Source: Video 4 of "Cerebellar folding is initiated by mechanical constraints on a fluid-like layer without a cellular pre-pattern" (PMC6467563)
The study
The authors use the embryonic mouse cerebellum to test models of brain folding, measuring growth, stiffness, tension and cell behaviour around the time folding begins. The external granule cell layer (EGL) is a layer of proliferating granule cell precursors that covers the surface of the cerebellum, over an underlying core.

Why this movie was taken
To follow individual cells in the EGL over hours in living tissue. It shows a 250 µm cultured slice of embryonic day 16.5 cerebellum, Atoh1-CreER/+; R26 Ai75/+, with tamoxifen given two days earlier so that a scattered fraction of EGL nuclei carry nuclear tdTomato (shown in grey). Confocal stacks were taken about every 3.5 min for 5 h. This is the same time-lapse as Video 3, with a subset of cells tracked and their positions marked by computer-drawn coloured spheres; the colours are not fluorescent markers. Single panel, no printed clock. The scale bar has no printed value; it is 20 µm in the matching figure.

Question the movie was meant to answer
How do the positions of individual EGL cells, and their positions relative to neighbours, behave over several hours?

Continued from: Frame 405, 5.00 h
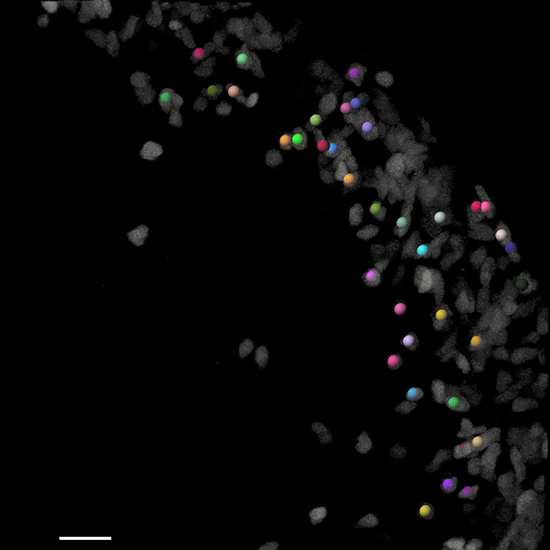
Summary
The EGL is a germinal layer of Atoh1-lineage granule cell precursors that multiply beneath the pia over the cerebellar core. Throughout the 5 h, individual precursors moved along the layer and across its depth, crossing neighbours while the layer kept its outline. Motion was evident by 0.17 h. One cell ran about 21 µm along the surface by 0.85 h, and others changed radial order from 1.23 to 1.97 h. Many waited, jumped and stopped. Tapered nuclei, clearest at 3.33 h, suggest nuclear pulling into a leading process. Two very probable divisions, at about 0.4 h and 2.4 h, each passed through a round, diffuse stage before two compact nuclei appeared; other pairs that emerged from overlap were neighbours meeting and parting. Some pairs stayed together for a time and some approaches reversed. Core nuclei shared a slow shift of about 10 µm over 5 h, too slow and uniform to explain the traffic. A proliferating layer whose cells exchange neighbours could, in principle, expand over the core and relax internal stress while remaining continuous.

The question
Individual EGL cells do not keep their positions or neighbours over several hours. They move in different directions and at different times. Typical (root-mean-square) displacement of tracked nuclei grew from about 9 µm over 1 h to 18 µm over nearly 4 h, roughly with the square root of time, as expected of wandering cells. Neighbours last tens of minutes to a few hours: ten of 18 tracked pairs within 12 µm at 1.23 h were still that close at 2.65 h, but at most one of ten such pairs at 2.65 h was at 5.00 h. A mid-band pair about 3.5 µm apart at 0.00 h was about 6 µm apart at 2.65 h, 11 µm at 3.95 h and 16 µm at 5.00 h. Conversely, two outer cells roughly 43 µm apart at 0.85 h lay about 3 µm apart in projection at 5.00 h. The movie answers the positional question clearly for the tracked subset, although distances are projected and overlap permits occasional tracking errors. It only partly addresses mechanics: exchange supports fluid-like behaviour, but neither force nor membrane contacts are shown.

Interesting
1. Motility differs strongly between cells, and depth alone does not explain it. From 0.61 to 5.00 h some lower core-facing precursors shifted only about 3 to 12 µm while outer mid- and lower-band cells moved 20 to 43 µm, yet one upper core-facing cell moved about 44 µm and two outermost upper cells only 2 to 12 µm. Cell-cycle phase, local adhesion or guidance could differ. Confidence is moderate for unevenness, low for any cause, because few cells are tracked. Three-dimensional tracking with proliferation and differentiation reporters would test it.

2. Probable sisters disperse slowly. The 0.4 h pair wandered between about 7 and 18 µm apart and was still about 13 µm apart at 5.00 h; the 2.4 h pair stayed about 4 to 8 µm apart until 4.26 h, then parted to about 17 µm. In chick slices, daughters often migrate apart in opposite directions (PMC6811643), so clones here may mix gradually. Confidence is moderate that these are sisters, low for the rate, with only two pairs. Sparse labelling with chromosome and membrane reporters would confirm lineage; blocking myosin II would test whether dispersal needs active motility.

3. Two core nuclei, about 14 µm apart at 0.00 h, formed a dumbbell at 2.65 h, then alternated between joined and separate, remaining close at 5.00 h. They may be migrating cells in repeated contact; division is unlikely because both were separate beforehand. Confidence is moderate for touching, low for adhesion. Membrane labelling and identity markers would distinguish contact from overlap.

